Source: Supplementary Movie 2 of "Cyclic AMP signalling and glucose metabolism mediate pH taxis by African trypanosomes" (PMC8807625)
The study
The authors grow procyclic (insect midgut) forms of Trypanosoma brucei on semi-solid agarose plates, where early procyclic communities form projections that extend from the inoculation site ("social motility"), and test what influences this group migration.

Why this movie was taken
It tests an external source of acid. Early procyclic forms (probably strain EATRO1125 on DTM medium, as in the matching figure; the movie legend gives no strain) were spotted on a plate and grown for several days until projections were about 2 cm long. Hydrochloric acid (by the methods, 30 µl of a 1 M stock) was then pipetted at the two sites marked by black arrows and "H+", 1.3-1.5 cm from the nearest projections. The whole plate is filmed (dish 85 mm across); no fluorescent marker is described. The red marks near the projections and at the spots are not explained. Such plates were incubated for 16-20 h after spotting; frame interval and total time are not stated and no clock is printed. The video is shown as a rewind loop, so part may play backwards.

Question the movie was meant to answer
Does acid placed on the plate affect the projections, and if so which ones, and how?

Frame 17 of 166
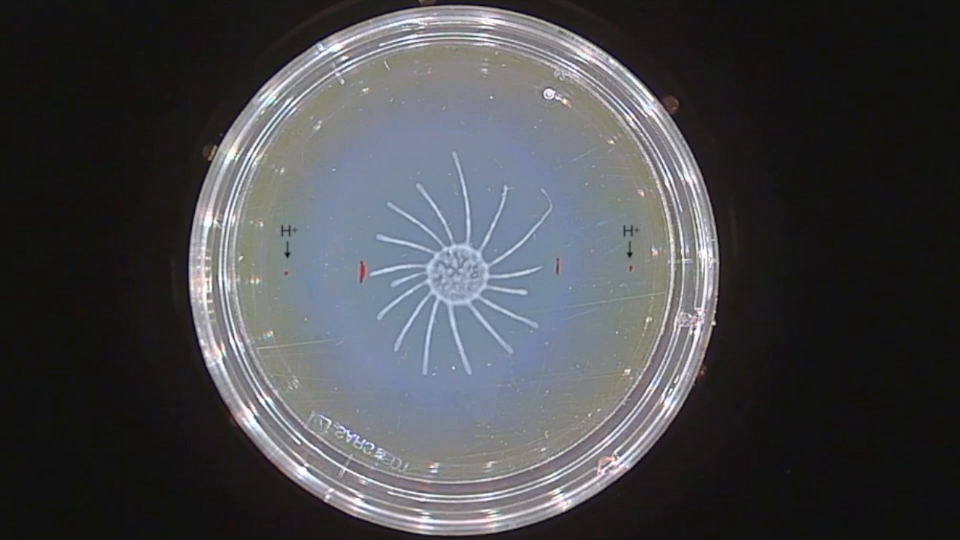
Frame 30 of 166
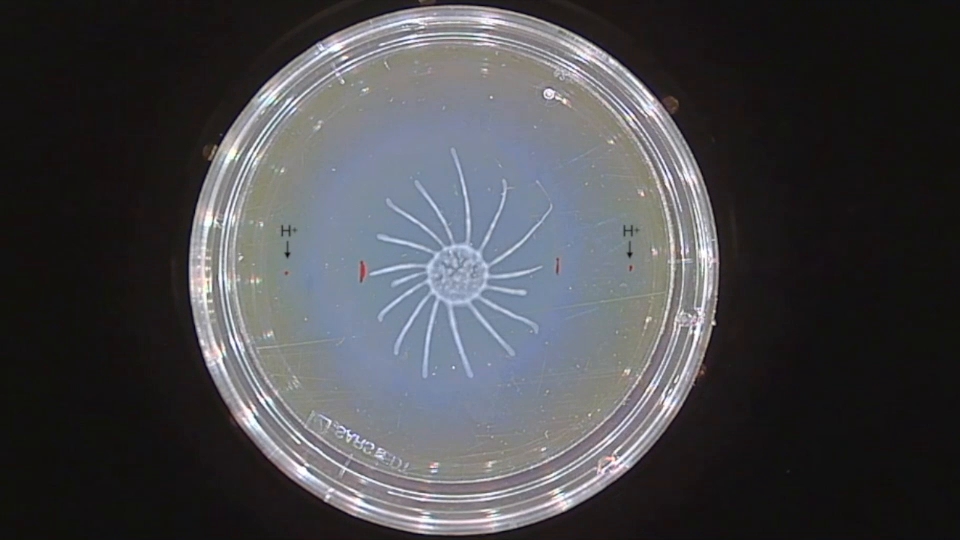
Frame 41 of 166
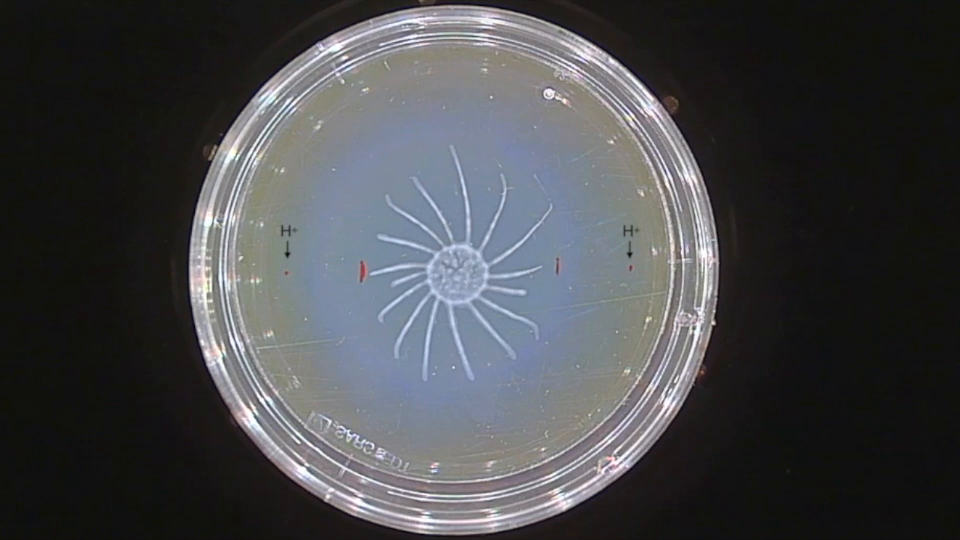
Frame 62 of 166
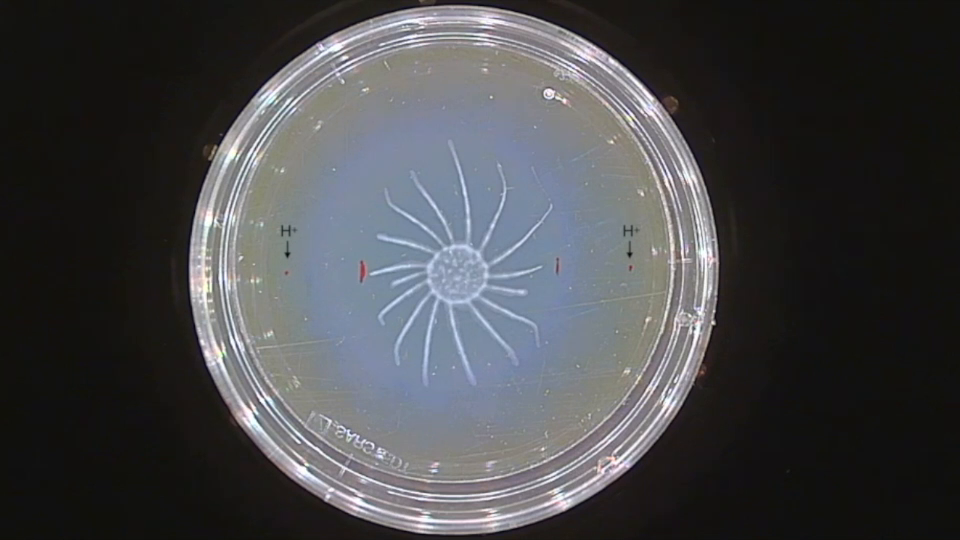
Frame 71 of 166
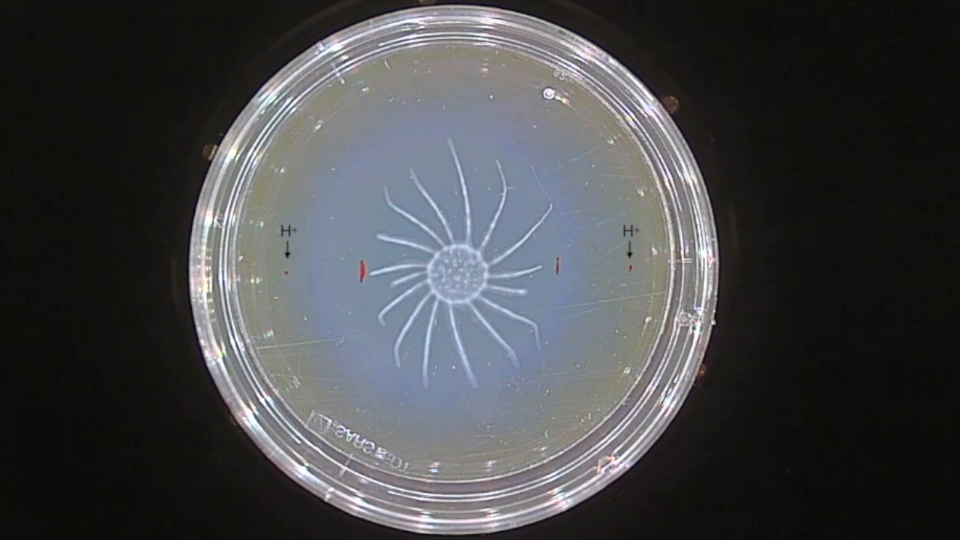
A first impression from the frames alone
Arms at similar distance from the acid have opposite fates: short ones stall, longer neighbours turn and keep growing. Seen: on each flank a short arm beside the facing one makes no net progress through the whole pass and never bends. The next arm round curls away and advances. Estimated from the contact sheets, the short tip and the curling tip start at roughly the same distance from the acid spot (about 17 mm). Local acid dose alone therefore does not predict stall or turn. Inference: heading relative to the gradient may decide the outcome. Alternatively, short arms are hemmed in by two neighbours, or had already stopped growing before the acid was added. The notes mention the stalled short arms but not that they match the turning arms in distance, and the pattern recurs on both flanks.

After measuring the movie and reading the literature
Arms aimed at acid stop; angled neighbours turn
In the one plate filmed, the 5 of 16 arms of a trypanosome colony that pointed most directly at spotted acid stopped, whether short or nearly full length, while the other 11, three of them at much the same distance from the acid, kept moving by bending away or carrying on.

Tests the claim needs but cannot have here: film before acid, pH at the tips, and a second filmed acid plate. What follows is one plate, 16 arms.

Trypanosome colonies on agarose send out arms, and this plate received acid on two sides. The first reader saw that on each side a short arm stopped while the next arm round, at much the same distance from acid, turned and grew on.

The pixels support most of this on 2 of 2 flanks. The short tips start 17.1 mm from acid and gain nothing; the curling neighbours start at 16.2 mm (left) and 17.9 mm (right) and end 1.5 and 4.1 mm away after bending. The order of distances is opposite on the two sides, so distance alone does not set the outcome. A count of newly covered ground agrees for 15 of 16 arms; it misses one thin branch visible by eye. But shortness is not what stalled arms share: a 9.1 mm arm and both facing arms stop unbent too. Nor are the short arms inert: they creep forward until frames 5-6 and then draw back slightly, less securely on the left. Turning tips can draw back as well.

What the 5 stalled arms share is direction. All point within 33 degrees of the acid; the other 11 point at least 52 degrees away, and this survives plausible picking errors in 93% of draws. Distance, length and crowding overlap, though length and distance predict almost as well over all arms. Heading was chosen after looking and cannot be told apart from position round the colony. That head-on tips are trapped between outside acid and the colony's own acid is inference.

The main rival for the short arms is prior weakness: they began at a quarter to a third of usual speed, and an untreated colony in Fig. 3b has short stubs. Against it, 3 of 3 short arms on plates without acid kept growing, and a nearly equally slow neighbour turned.

The paper states that acid makes arms stop or move away, tabulates a mean of 1 mm back from acid, and Fig. 3b appears to show this very community at the end. Stopping or diverting was described in 2010 for arms meeting other colonies. What is left as new is only the sorting of arms by heading. In Fig. 3b stalled tips look dim for GPEET, but the paper's RNA comparison of responding tips shows no such change. Spotting acid at set angles to single arms, filmed beforehand with a pH indicator, would settle it. This is a modest refinement of a known response.

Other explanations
1. Short arms already slow or failing before acid (0.45 as a contributor for the two short arms). For: creep in frames 2-9 about a quarter to a third of the usual 0.19-0.32 px/frame; the NaOH-plate short arm was also slow at first, 0.083; the untreated community in Fig. 3b has three stubs with dim GPEET (early-form marker) tips. Against: the left curling arm was nearly as slow (0.096) and still turned; a 9.1 mm arm stalls too; 3 of 3 control short arms continued.

2. Lower total pH at short tips, lying 3-4 mm deeper in the colony's own acid (0.30, compatible with heading). For: the paper shows communities acidify plates. Against: unmeasured; does not explain the long upper-left staller.

3. Hemmed in by neighbours (0.15). For: left short tip has the smallest gap, 4.5 mm. Against: right short and right curling tips share a 5.3 mm gap; the NaOH-plate short arm, also 5.3 mm, advanced.

4. Acid distance alone (0.12). For: over all 16 arms distance predicts well (AUC 0.93); the true droplet spread is unknown, and the upper-right arm at 16.1 mm reacted as early as facing arms (frames 3-8). Against: left pair reversed; that same arm turned and ended 7.0 mm away while two at 17.1 mm stopped.

5. Artefact (under 0.03): drift about 0.5 px, rewind excluded.

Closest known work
Nearest opened: PMC8807625 (source). Same: arms stop or turn near acid, facing side draws back about 1 mm. Left as new: only which arms stop and which turn, sorted by heading against distance and length.
PMC2813273 (opened by passages): projections nearing another community 'either halted advancement, or diverted paths'. Same two fates; the cause is another colony, and no angle or distance rule is given in the passages read.
PMC4214818 (opened by passages): early forms are repelled by communities; lone arms curve clockwise. No stop-or-turn rule found.
Not opened, abstracts only: PMC7426175 (arms redirect towards E. coli); PMC11653114 (colony shape metrics); PMC11402855 (E. coli fleeing a repellent wave drift sideways, loose analogy).

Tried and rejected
Colour as a pH readout: near the HCl spots and at short and curling tips it hardly changes, though NaOH spots do show a change. A check's tracker on the left facing arm is biased by the red mark; the a check kymograph was used. Tracker values after an arm leaves its straight line are failures; final positions were picked by hand. New-ground count misses the upper-right arm's thin branch and scores 8 px for the right short arm. Skeleton endpoints missed arms or caught red marks. GPEET loss as a marker of stalling: seen by eye in one lift only, not quantified, and Fig. 4b shows no significant GPEET change in collected tips. A check was a mistyped tool.

